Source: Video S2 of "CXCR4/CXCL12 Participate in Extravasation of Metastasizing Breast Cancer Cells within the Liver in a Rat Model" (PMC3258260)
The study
The authors compare two human breast cancer cell lines, MDA-MB-231 (described as highly metastatic) and MDA-MB-468 (less metastatic), testing adhesion and migration on different extracellular matrix proteins with or without CXCL12, in culture and in rat liver.

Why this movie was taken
It belongs to the time-lapse motility assays in culture. MDA-MB-468 cells, starved overnight in serum-free medium, were trypsinised, resuspended and added to a laminin-coated dish for 20 min. After washing, serum-free medium with 25 ng/ml CXCL12 was added throughout the dish, and filming followed. Single greyscale panel; it looks like phase contrast (bright halos around cells), though the paper does not state the optics for this file. No colour marker is visible. The paper gives 30 s intervals for 1 h, matching the 121 frames. No clock or scale bar is visible; scale is unknown.

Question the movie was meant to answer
What shapes do MDA-MB-468 cells take on laminin with CXCL12 over an hour, and how, if at all, do they move?

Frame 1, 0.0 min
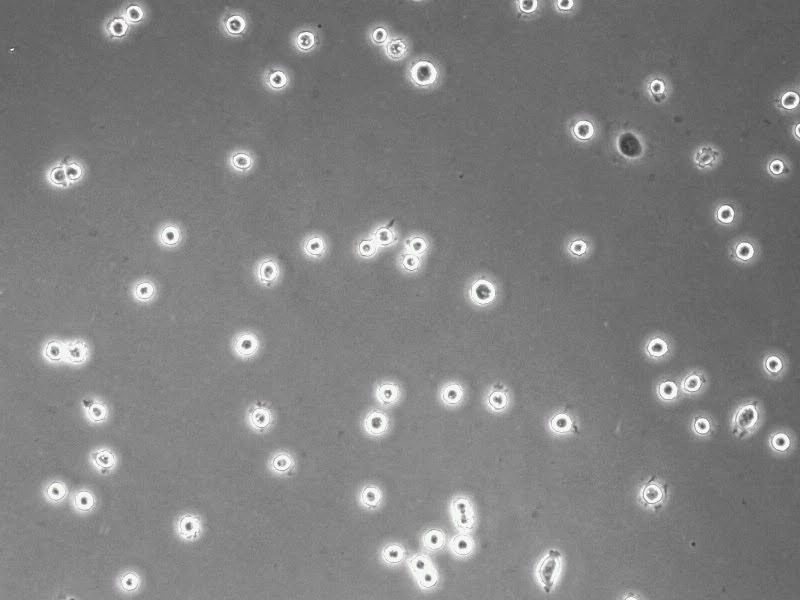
These are MDA-MB-468 breast carcinoma cells, stripped of their old contacts by trypsin and now re-establishing adhesion on laminin. In epithelial cells generally, laminin is bound by integrins such as α6β4, α6β1 and α3β1, which link to the cytoskeleton and let actin polymerisation push the membrane out into lamellipodia, while myosin II contraction can instead drive blebs. CXCL12 acting through CXCR4, a Gi-coupled receptor, is known from other work to feed into PI3K, Rac and Rho signalling and to modulate integrin avidity. Because the chemokine is uniform and serum is absent, the assay asks whether it alters shape and random motility; there is no gradient to steer by.

At the start, most cells have attached but hardly spread: they are still near-spherical, thick enough to give intense phase halos, with cortical tension probably outweighing adhesion. Several already carry small, ragged projections at their margins, which could be early blebs, ruffles or short protrusions; one still frame cannot separate these. Two cells are elongated and less rounded, with irregular protrusions at their ends, so spreading is uneven across the population. One dark cell without the bright rim of its neighbours may be dying or lying at another focal level. Touching pairs could be incompletely dissociated cells or recent daughters.

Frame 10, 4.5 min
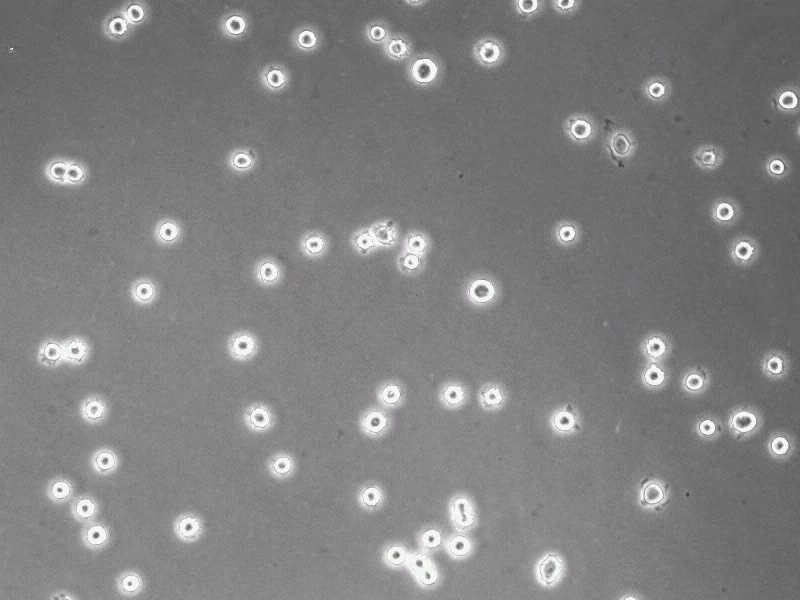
The cells are still negotiating their grip on laminin: contraction outweighs spreading, and none has flattened into a broad lamellipodium. Short projections come and go around the rounded bodies within a minute or so, which fits dynamic blebs or small ruffles driven by cortical actin and myosin; the sampling cannot tell these apart. The two elongated cells become shorter and rounder, so their extended shapes were not held by stable adhesions.

The dark cell stays smooth until about 3 min, then by 4 min gains a bright rim and ragged edge projections. It was therefore more likely a flatter cell that contracted than one out of focus, though injury remains possible.

Some cells shift gradually, and one comes to rest against a neighbour. Nearby cells barely move, arguing against uniform drift, but weakly held cells could roll or be nudged, so crawling is unproven. A defocused sphere passes through around 1 min, and two cells newly appear, probably settling from suspension. Without an untreated control, none of this can be assigned to CXCL12.

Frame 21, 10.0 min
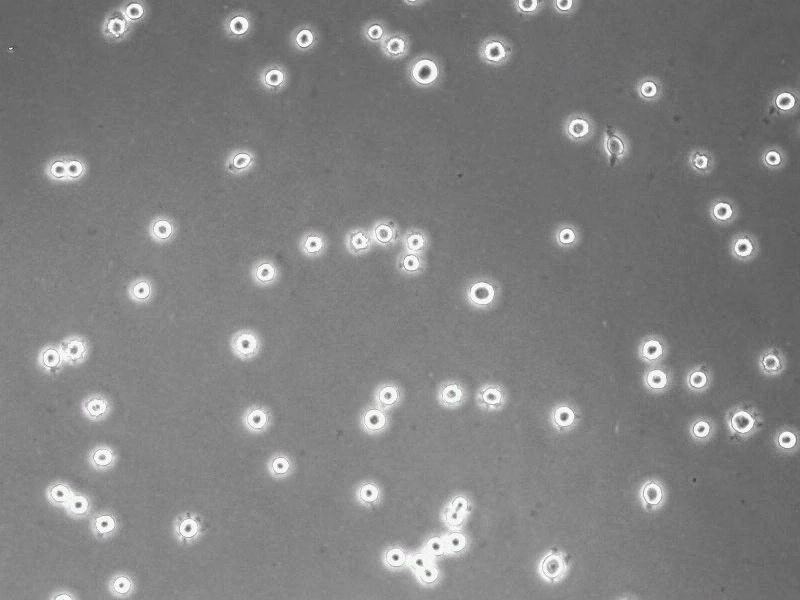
The cells are still testing the laminin without committing to a front: protrusion is active, but it is short-lived and rarely keeps one direction. The large oval cell in the loose group on the right shows this best. Its dark, ragged projections sit mainly along one side at first, then appear on the opposite side by about 8 min, and surround a rounder body by 10 min. Neighbours put out similar projections and lose them within a few minutes, probably because new adhesions fail before myosin tension or membrane retraction pulls the edge back. Blebs would look much the same here.

One cell differs. It keeps protrusions at two opposite poles throughout, while its body narrows into a spindle, suggesting firmer anchorage at both ends but no obvious leading end.

Displacements stay small and unsteady. In one touching pair, the lower cell moves away and then back, while other cells come into contact, so the movement looks more like jostling or weak wandering than persistent crawling.

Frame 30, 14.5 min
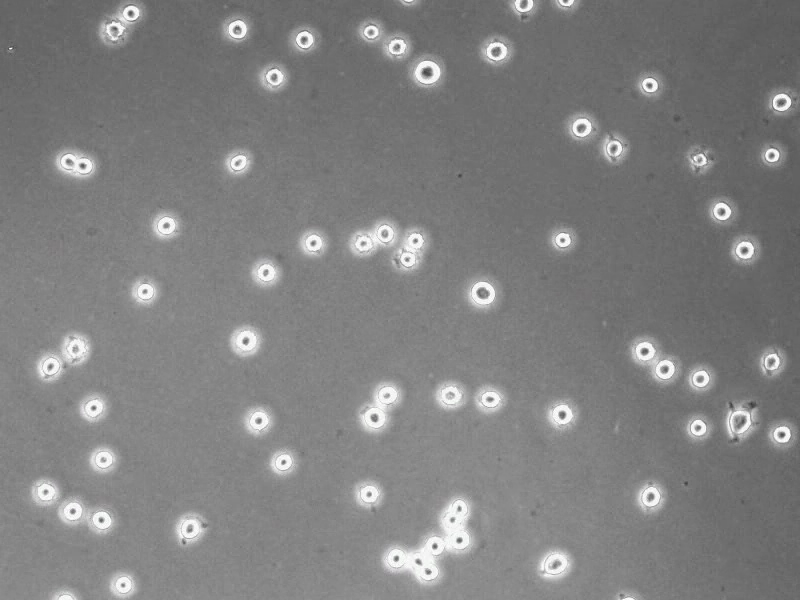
The cells' grip on laminin is still provisional, but one cell now seems to be pulling against several holds at once. The large cell in the loose group on the right, ringed by ragged projections until about 13 min, becomes angular by 14.5 min, its edge drawn out at several corners and its halo thinner. That fits protrusions that have gripped the substrate while the cortex contracts between them, an early spread state without a front.

The spindle cell does the reverse, shortening and rounding, so its two poles were less firmly anchored than I suggested at 10 min.

Cell contacts are also variable. The lower-left pair separates around 14 min, its lower member now nearer a third cell, whereas the doublet at upper left shifts and turns as a unit, suggesting a stronger junction or recent daughters. In the left-hand pair, the lower cell moves slightly away while its projections mostly point that way; protrusion may contribute, though rolling remains possible. Most cells stay round and nearly in place.

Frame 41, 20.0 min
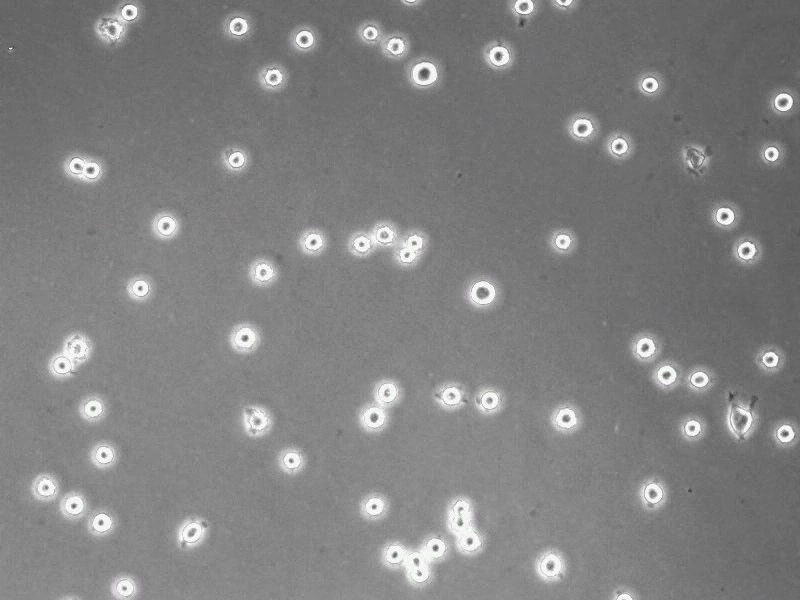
More cells are now turning protrusion into hold on laminin, though most remain round. The angular cell in the right-hand group keeps its corners and stretches into a taper opposite two dark projections, so its holds have lasted over five minutes, supporting adhesion under tension. The small ragged cell at upper right enlarges from about 17 min and largely loses its halo, which suggests flattening, although injury could look similar. A cell left of centre, smooth until about 17 min, then grows coarse projections and becomes irregular by 20 min.

Others let go: the former spindle at upper right becomes smooth and round, as does the oval cell at lower right.

One round cell below centre takes what looks like a true step. Its single dark projection keeps its tip in place while the body closes on it, advancing about three-quarters of a body width by 18 min and covering the projection before it stops, smooth. A fixed tip with a body drawn onto it fits adhesion and traction better than free rolling, but no second step follows by 20 min. In the left-hand pair, the lower cell returns to its partner, so its earlier departure was not directed migration.

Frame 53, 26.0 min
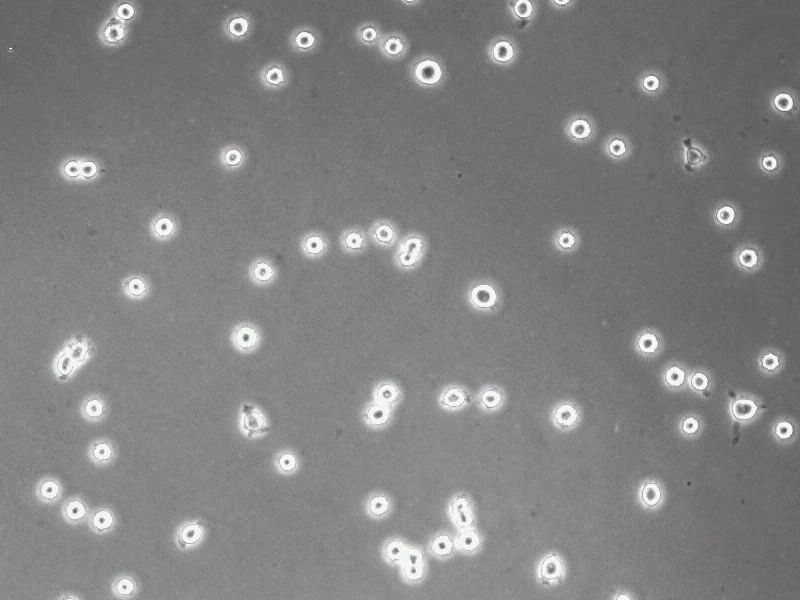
Adhesion remains reversible even in the best-anchored cell. In the right-hand group, the tapered cell drops its trailing hold between 20.5 and 21 min, and its body recoils toward the two dark projections and rounds up. That speed suggests stored contractile tension released by a failed adhesion. One projection then fades, while a new one emerges on the opposite side from about 22 to 23 min and is long and thin by 26 min. So the holds I credited at 20 min with lasting were weaker than they looked, and the short advance did not become crawling.

The thin-haloed cell at upper right keeps remodelling into a triangle with projections at its corners, which makes injury less likely and active spreading more likely.

The left-hand pair lies closer together as its lower cell elongates against its partner, and the central doublet also tightens, possibly through cell–cell adhesion. In the lower cluster, one cell shifts from one neighbour to another. Most cells remain round.

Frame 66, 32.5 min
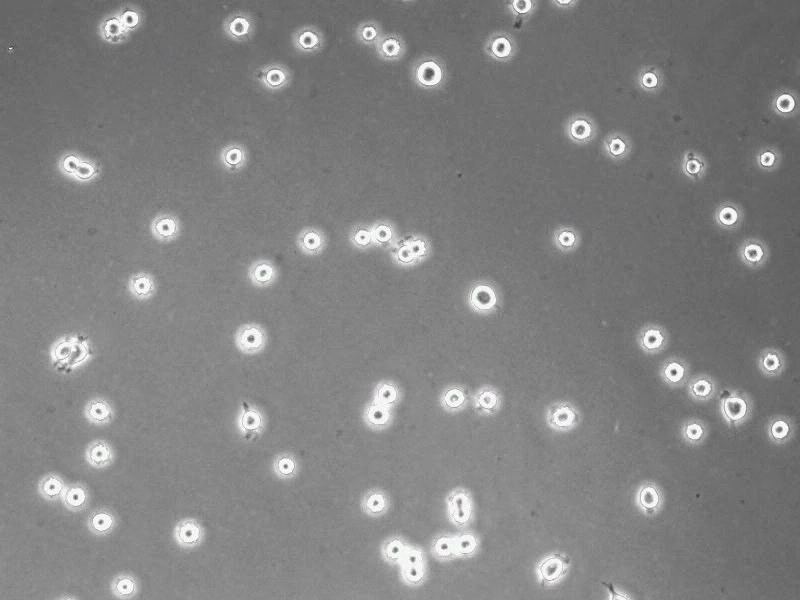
The cells' spreading on laminin is reversing as often as it advances. The triangular cell at upper right narrows onto two poles by 27 min, then collapses between 27.5 and 28.5 min into a small, round, bright-haloed body with short projections, so its spread state was temporary. The large cell in the right-hand group regains a triangular outline, then rounds up between 31.5 and 32.5 min. In the left-hand pair, the lower cell extends a dark tip away from its partner by 29 min, then recoils against it between 32 and 32.5 min. Such abrupt rounding after minutes of extension fits actomyosin tension pulling weak adhesions loose.

One cell goes the other way: at the lower edge, right of centre, a cell pushes out a dark foot from about 29 to 30 min, and its visible side is drawn into a taper behind it by 32.5 min, so this foot has probably gripped.

The irregular cell left of centre also rounds, keeping projections at two opposite ends, one thinning into a spike. Meanwhile, the central doublet becomes newly ragged.

Contacts keep changing: two cells beside that doublet meet by 28 min, and the middle cell of the lower-left trio swaps neighbours around 31 min. These short shifts still do not establish crawling.

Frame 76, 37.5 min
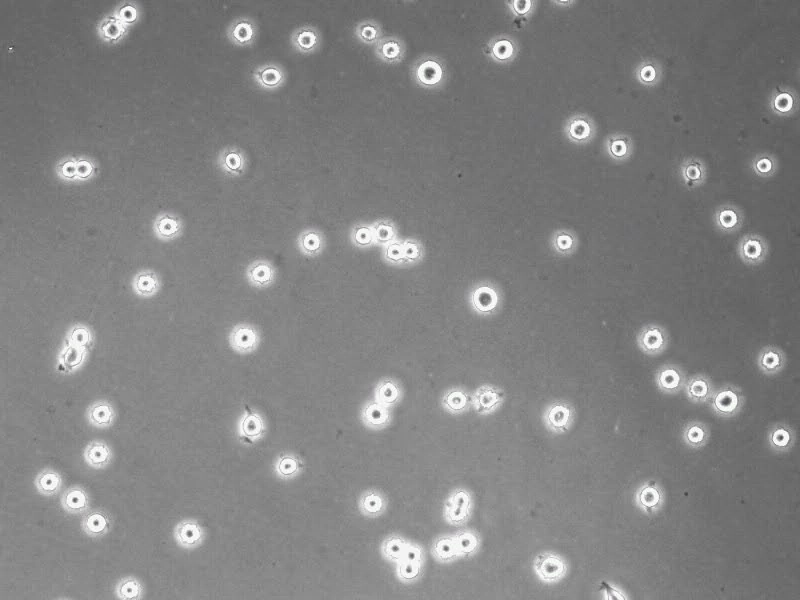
Adhesion to laminin keeps cycling between grip and release. The large cell in the right-hand group sheds its ragged projections by about 34 min and ends smooth and round, pressed closer to a neighbour. The large cell at lower right shows the whole cycle: already stretched between two dark poles by 33 min, it becomes tapered and angular at 34 to 36.5 min, then rounds by 37.5 min, consistent with contraction overcoming recently formed holds. The cell at the lower edge holds on longer, staying drawn out into a taper behind its dark foot throughout, while the right member of the central side-by-side pair draws out several corners, so new cells are still entering the spread state.

The cell left of centre keeps its opposed poles, though its upper spike shortens around 34 min and then re-extends, suggesting renewed protrusion rather than one stable anchor.

In the left-hand pair, the rounder cell slides around its partner to the opposite end from the remaining dark projections, yet contact holds; cell–cell adhesion probably tethers them. The central doublet loses its raggedness and shifts against the adjacent pair. These remain local rearrangements, without sustained crawling.

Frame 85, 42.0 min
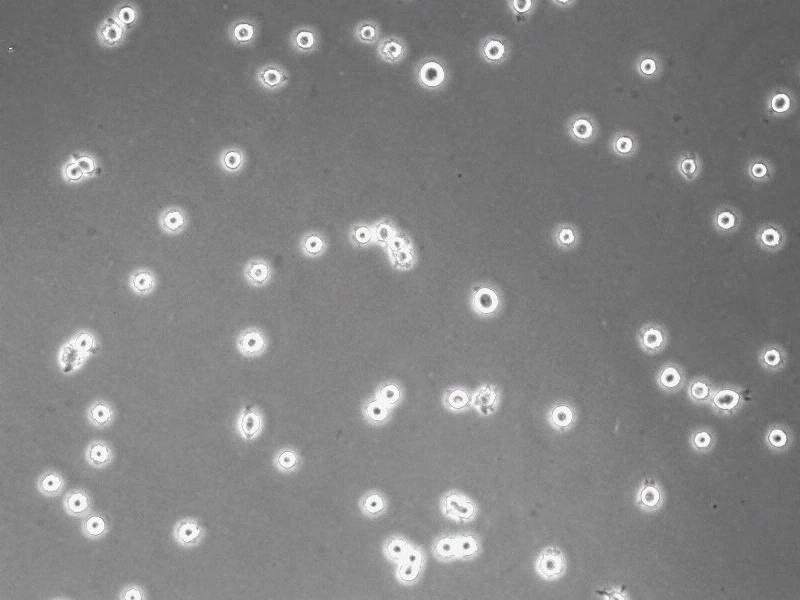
Contractile rounding again fails to be an end state: the large cell in the right-hand group, smooth at 37.5 min, protrudes first toward its neighbour (38 to 39 min), then from the opposite side by 40 min. Its body is oval along that axis by 42 min, probably because both ends grip the laminin and it is stretched between them. The small ragged cell above it also draws out two opposed projections, narrows, then shortens by 42 min. Left of centre, the spiked cell loses its long upper extension, keeping short poles.

Cell pairs rotate without separating. The pair above the lower cluster turns steadily through roughly a right angle, and the lower central doublet swings in line with its neighbours as it turns ragged. Cell–cell adhesion probably holds them while uneven traction, or passive rolling, turns them.

One cell at far right shifts by about a body width, mostly after 40 min, with no obvious leading protrusion, so rolling or blebbing fits better than lamellipodial crawling.

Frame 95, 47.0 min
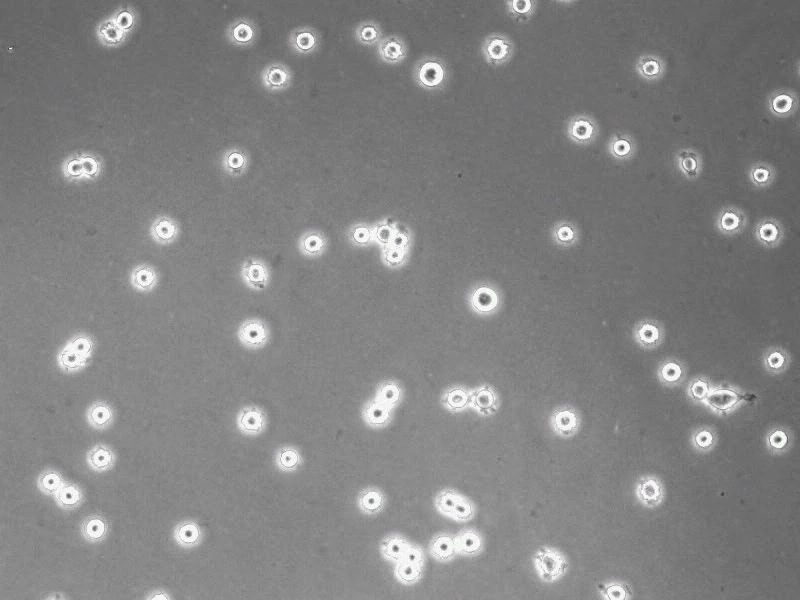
The large cell in the right-hand group now makes its most convincing stretch so far: it draws out from an oval into a spindle by 47 min, its halo thinning and its tip reaching toward the dark projections beyond it. Holds at both ends, one possibly on its neighbour, are probably keeping it under tension; earlier recoils caution against calling this stable.

Elsewhere holds fail. Left of centre, the opposed-pole cell rounds by 43 min, and the cell that had been tapered at the lower edge rounds by about 44 min with only short projections left. Another cell left of centre gains projections on its left side by 44.5 min, then mainly below, so protrusion is shifting rather than polarising. Both far-left pairs lose most of their ragged projections but stay joined.

The middle cell of the lower-left trio slips back to its upper neighbour. A different cell, at the lower edge on the left, travels rather more than a body width rightward, quite steadily. This is more persistent than most displacements, but the part of the cell in view stays round and smooth with no projection ahead, so passive rolling fits at least as well as crawling.

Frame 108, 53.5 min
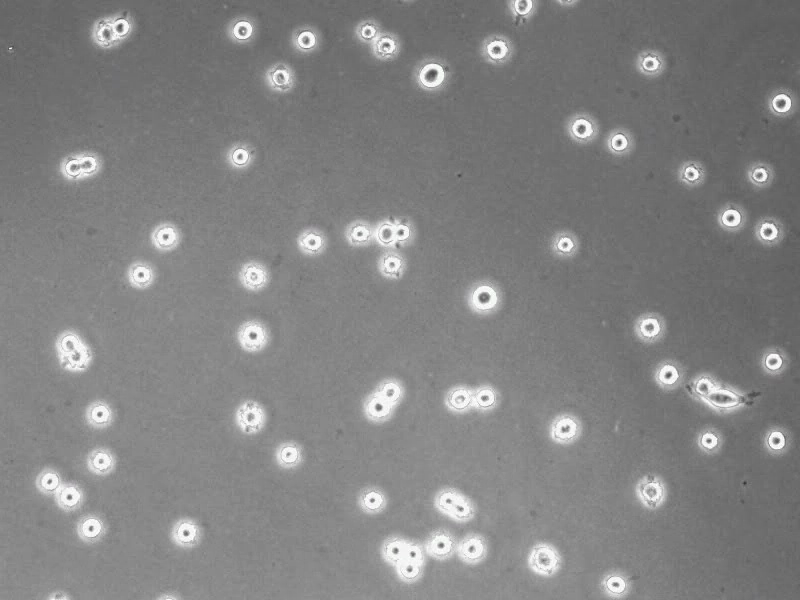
The spindle in the right-hand group now keeps its stretched shape throughout, longer than its earlier stretches, so adhesion is at least matching contraction. Its free end forks into several dark tips. Near its other end, projections appear beyond the small neighbour from about 50.5 to 51 min and are clear by 53.5 min; they are probably the spindle's own rear reaching past that cell to laminin, since its tapering edge runs toward them, though the neighbour could have made them. The body barely advances, consistent with opposing holds and no dominant front.

The small ragged cell above shows something close to a step: a projection lengthens below it at 48 to 50 min, then the cell rounds by about 52 min, displaced about half a body width that way. Traction and rear release could explain this, but it stops there.

In the central group, the lowest cell parts from its neighbours by about 50 min while another moves up beside them, and the adjoined pair near the lower trio also separates. The far-left pair instead turns intact, becoming ragged again. Contact strength evidently varies; most cells remain round.

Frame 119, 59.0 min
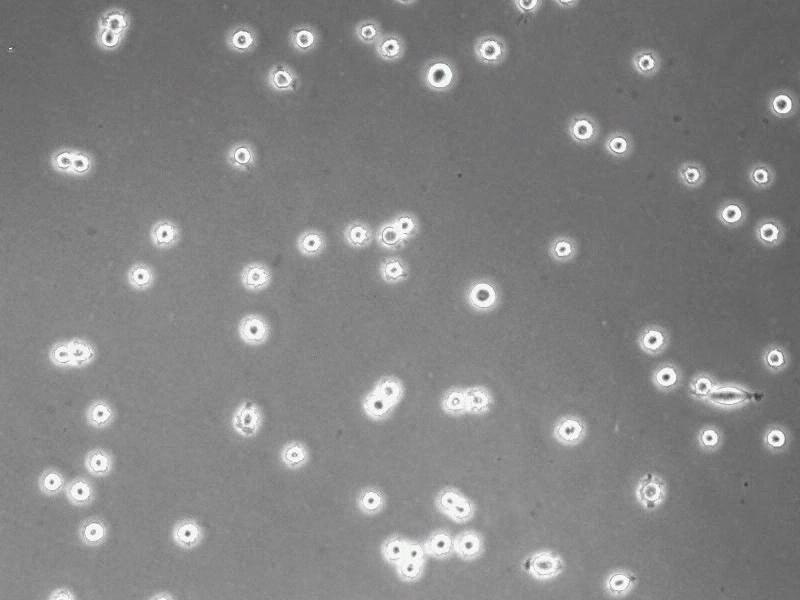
A few more cells now stretch between opposite holds on laminin as the hour ends. In the right-hand group, the spindle stays elongated, and its forked free end condenses into one dark tip by 59 min. The projections beyond its small neighbour last until about 58.5 min, lying in line with the spindle's tapering rear edge, so they are probably its rear foot; they have largely faded by 59 min while the body is still stretched. Its body shifts only slightly toward the tip.

The large lower-right cell lengthens from about 56 min, with dark projections at opposite ends. The smaller cell at the lower edge, now in view, does the same at 56 to 57.5 min before its projections shorten. Left of centre, the ragged cell concentrates its projections at two poles and becomes oval. All fit opposing traction, which changes shape without moving the cell far.

The upper-left doublet turns through more than a right angle, intact; the far-left pair also turns by 55.5 min, one member later becoming ragged again. Cell–cell adhesion probably holds them.

Most cells remain round, with short-lived protrusions and small local shifts rather than sustained crawling. Without an untreated control, CXCL12's contribution stays open.

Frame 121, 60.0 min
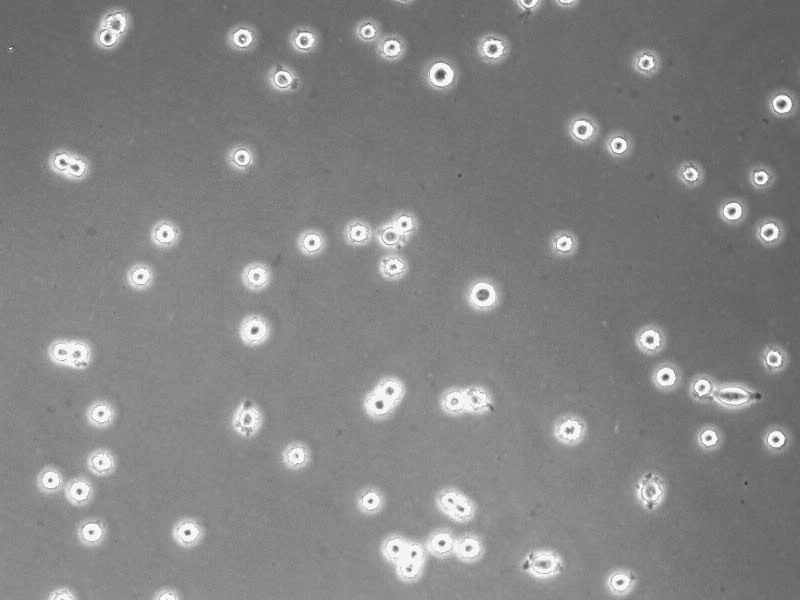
The spindle in the right-hand group is pulling unequally on its two holds as the hour closes. Its dark tip stays put while its body shortens slightly and shifts a fraction of a body width toward it. The opposite end thins into a narrow dark strand passing beside the small neighbour, opening a gap between the two cell bodies, and no dark foot now reaches clearly beyond that neighbour. This fits contraction against a firm tip and a weaker rear attachment that is giving way. Whether the remaining strand still grips laminin or the neighbour is unclear, so this is at most the start of a step.

Elsewhere, protrusion restarts locally: the right member of the central side-by-side pair extends a dark, curved process away from its partner by 60 min, and the far-left pair grows a small projection below. The upper-left side-by-side pair tilts without separating.

Most cells remain round and nearly in place, so sustained crawling is still not seen, and CXCL12's role cannot be judged without an untreated control.

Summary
MDA-MB-468 cells on laminin pit protrusion and new adhesion against cortical contraction; integrins and actomyosin are the likely agents, though neither is labelled here. At 0 min most cells are round, thick and barely spread, with a few elongated. Most short projections come and go within minutes, and the initially elongated cells shorten by about 4.5 min, so early holds are weak. A few holds last longer: one cell at the upper edge keeps projections on the same side from about 16 min onward, yet hardly moves.

The large cell in the right-hand group shows the cycle best: angular at 14.5 min, tapered at 20, recoiling at 20.5–21, smooth and round at 37.5, then a spindle at 47 that persists to 60 min. This suggests that adhesion eventually matched contraction in that cell. Others stretch for a while, including a cell at the lower edge (tapered at about 32–39 min, round by 44) and the lower-right cell (33–36.5 min, and again from about 56). Pairs form, part, or rotate intact, implying variable cell–cell adhesion. Most cells end round and near where they began.

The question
The movie answers this partly. Shape is clear: most cells stay rounded with transient ragged projections, while a few become angular, tapered or spindle-shaped (14.5, 47 and 60 min); no broad, sustained lamellipodium appears. Motion is mainly local shifting, pair rotation and shape change, without clear persistent crawling. The cells that could be followed throughout end at a median of less than half a body width from their start. The clearest single step is a round cell below centre that advances about three-quarters of a body width onto a fixed projection at 14.5–18 min, then stops; the small ragged cell at upper right shifts about half a body width at 48–52 min. Several cells travel roughly a body width, but rolling, blebbing and weak crawling cannot be separated; the longest run, at the lower edge on the left, is by a smooth, round cell. Nearly stationary neighbours argue against uniform drift. In the companion movie, most MDA-MB-231 cells flatten and elongate on laminin with CXCL12 within the hour, so this assay can reveal spreading, and roundness here probably belongs to this cell line or preparation. That comparison changes the cell line, not the chemokine, so without an untreated control none of this can be credited to CXCL12.

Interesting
1. Several doublets turn through about a right angle or more without separating (upper left, and above the lower cluster). Cadherin-type adhesion could hold them while uneven traction turns them; other work reports E-cadherin in MDA-MB-468 cells (PMC5530912), though trypsin may have cut it here. I am confident of the rotation but not of its cause. Calcium chelation, junction labelling and a gentle-flow control would test this.

2. Stretched cells round abruptly after minutes of extension, two of them within one 30 s interval (20.5–21 min in the right-hand group, 32–32.5 min in the left-hand pair). This could be adhesion failure under myosin tension, with moderate confidence; active retraction is an alternative. Blebbistatin, traction-force microscopy and labelled adhesions imaged every few seconds would separate these.

3. One large cell stretches repeatedly while close neighbours stay round in the same medium. Cells may differ in integrin or CXCR4 level, cell-cycle stage or recovery from trypsin. The difference is clear, its cause speculative. Tracking cells with and without CXCL12 or a CXCR4 blocker, then staining those same cells, would test it.

